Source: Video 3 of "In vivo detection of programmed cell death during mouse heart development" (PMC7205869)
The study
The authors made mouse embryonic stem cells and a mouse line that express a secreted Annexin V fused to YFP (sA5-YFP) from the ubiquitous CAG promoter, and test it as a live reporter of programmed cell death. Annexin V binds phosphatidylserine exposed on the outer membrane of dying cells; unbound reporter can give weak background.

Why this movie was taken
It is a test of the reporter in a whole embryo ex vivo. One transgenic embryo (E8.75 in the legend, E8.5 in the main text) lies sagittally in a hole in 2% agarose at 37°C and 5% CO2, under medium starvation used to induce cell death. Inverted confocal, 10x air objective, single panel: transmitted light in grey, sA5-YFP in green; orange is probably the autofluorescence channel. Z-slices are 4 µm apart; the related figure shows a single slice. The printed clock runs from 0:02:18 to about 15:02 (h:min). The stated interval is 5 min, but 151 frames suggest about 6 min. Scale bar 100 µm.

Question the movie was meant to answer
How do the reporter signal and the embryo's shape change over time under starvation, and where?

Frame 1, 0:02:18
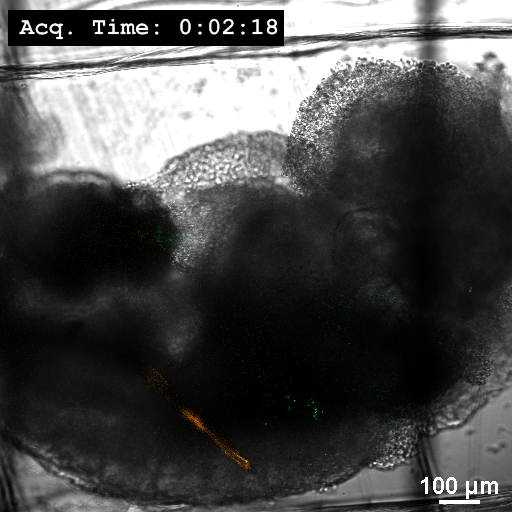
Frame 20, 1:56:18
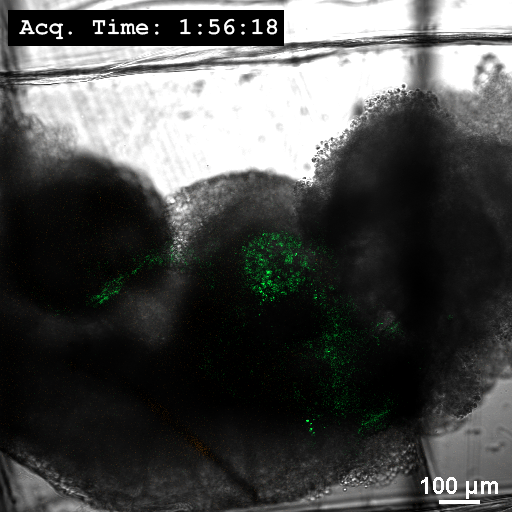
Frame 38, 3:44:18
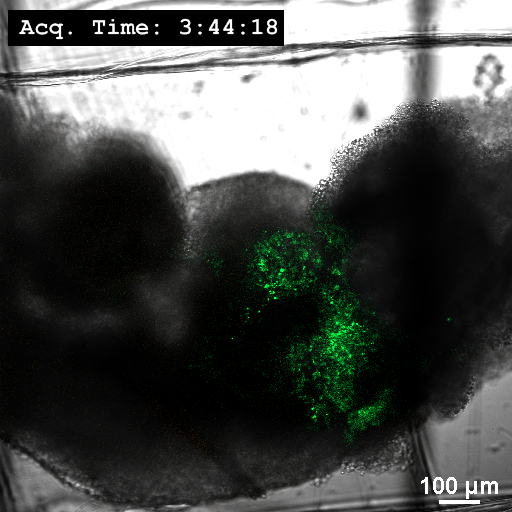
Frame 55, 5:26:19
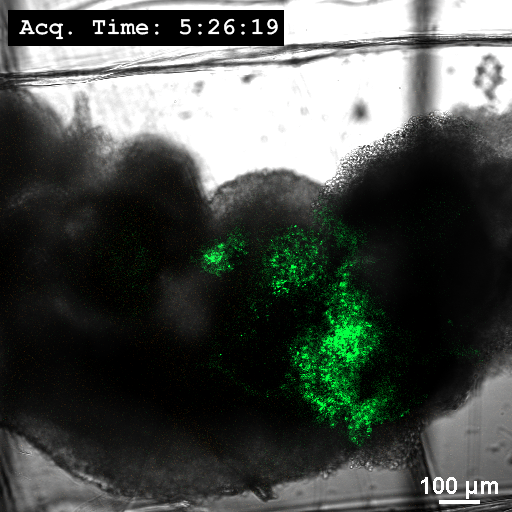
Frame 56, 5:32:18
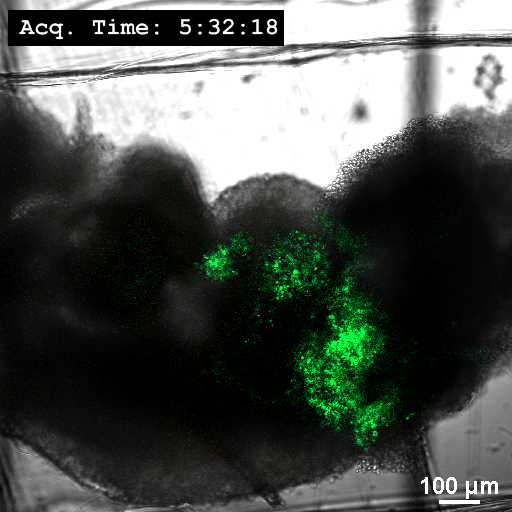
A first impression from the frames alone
The fibre leaves focus as the first large patch appears and returns only at the end, so the onset of death may be partly a change of plane. Seen: the fibre is bright at 0:02-0:26, fades through 0:50-1:14 and is almost gone by about 1:44, then returns sharply from about 13:38. The return argues against bleaching, so tissue or fibre probably left the displayed plane and came back. The fade overlaps the first rise of the rounded patch (0:50-1:44). Inference: some of the apparent first wave of death within an hour may be positive cells entering the plane. The middle 12 h may also sample a different depth from the start and end. Around the fibre, the start and end may be closer to a same-plane comparison, and there the gain from a few puncta to dense label supports real accumulation. The earlier notes used the fibre only for its late return.

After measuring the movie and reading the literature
Embryo slip may distort first death signal
In a one-slice movie of a starved mouse embryo, the embryo slips several times in the first two hours just as a marker fibre fades and the first big patch of dying-cell label appears, so part of that onset may come from a change of depth, though most of the rise happens between slips and depth itself could not be measured.

The test that would settle this, the original z-stack, is not available. Everything here is in-plane evidence from one fibre in one embryo, and movement in depth is inferred.

A starved mouse embryo carrying a secreted Annexin V reporter was filmed for 15 h. A stray autofluorescent fibre in the trunk acts as an accidental depth marker. The first reader was right that it fades as the first large green patch appears: half its bright pixels are lost by about 0:40 and nine tenths by about 1:26. It returns from about 13:10-13:26 and ends brighter than it began, so bleaching alone is unlikely. Its shadow persists in transmitted light.

The embryo does not sit still. It slips in 7 of the first 30 intervals, and by frame 19 the brain edge has moved 54 px, the fibre tip 22 and the heart region 18, which suggests tilt or roll. From frame 8 on, 4 of 4 slips coincide with above-usual patch gain, together about 38% of the rise to 3 h; 4 of 19 other intervals gain as much. At 2 of those 4 slips the patch core dims while its rim brightens, and during one a streak appears in a second block of tissue. Overall the patch goes from disc to ring, which scaling brightness does not reproduce. The video is one slice, 17 of 33, so a labelled dome moving into it would look like an onset.

Much speaks against a pure artefact. About 60% of the rise falls between slips. Three earlier slips bring no gain, and over all 30 intervals slip size predicts neither patch gain nor fibre loss. The fade leads the rise. From about 2 h the same puncta can be followed for an hour, and the trunk column rises nearly smoothly about a hundredfold. Slow depth drift and a real outward spread of labelling both fit the gain between slips. I give 0.75 to plane change contributing something and 0.4 to its explaining most of the onset.

The late part of the claim is not supported. Marks outside the embryo sharpen from about frame 131, and the fibre reappears at another angle and about 90 px away. Start and end cannot be treated as one plane.

The text and figures examined show the fibre at time zero and disclose the single slice, but mention no slip. Drift of this kind is well known. This is a caution about onset time in Fig. 3, not a biological finding. Maximum projections of the stack would decide it.

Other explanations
1. True outward spread of labelling in the bulge, coinciding with slips: fits the 60% of the rise between slips, the absent gain at 3 of 7 slips and the later persistence of puncta; does not need, but does not exclude, the step in a second tissue. As main cause of the onset 0.45.
2. Bleaching of the fibre: the fade is smooth (time constant about 0.7 h) and is not tied to slip size, which favours it or slow z drift over jerks; but the fibre returns brighter than it started, possibly through unbleached segments. As sole cause of the fade 0.15.
3. Microscope focus drift in the first 2 h: specks outside the embryo stay in place and about equally sharp (0.0165 to 0.0156); 0.1. The upper chamber line creeps 6.5 px, so gel relaxation is probably involved. Lamp changes and unknown speck depth limit this test.
4. Fibre moving independently of the tissue (the finder's refutation): tip and heart move 22 and 18 px, but adjacent tissue only 13 and 5 px with poorer matching, and later the tip protrudes beyond the dorsal edge. In z untested. 0.25 as main cause of the early fade.
5. Codec or display artefact: not favoured, since the jumps register as displacements. A blank strip in frame 15 (within rows 507-510) is unexplained.

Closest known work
Nearest paper opened: PMC10022679 (Fast4DReg; passages read). Same: lateral and axial drift from temperature or sample movement is common in 3D time-lapse, hinders quantification and can be corrected from one channel. Different: nothing on Annexin V, death timing or this movie. Left as new: only the application of that known artefact to the onset in this movie. PMC7205869 (source, opened): same data, no such reading. Seen as abstracts only, not opened: PMC13096779 (tracking a growing zebrafish tailbud), PMC5358112 (fixed-z culture). Six searches returned no re-analysis of this movie.

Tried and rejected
Against the reading: fade and rise increments do not match (r = -0.44); slip size does not predict fibre loss (rho 0.27, p = 0.14) or patch gain over all 30 intervals (rho -0.03, p = 0.89); 3 of 7 slips have no gain; detrended gain against shift rho 0.32, p = 0.09. Permutation for slips of 3 px or more: n = 3, p = 0.06 raw and 0.02 detrended; n = 2 from frame 8, p = 0.03 and 0.02. These cut-offs were chosen after seeing the slips, so they are exploratory. Start and end as one plane: not supported. Discarded measures: top-line sharpness (lamp saturation and creep); bottom-right registration locked to the scale bar (repeated on specks); puncta correlation with too small a window (repeated); inconsistent phase-correlation flow (replaced). Fibre tip tracking ended at frame 19. Puncta persistence before frame 15 is limited by weak signal.

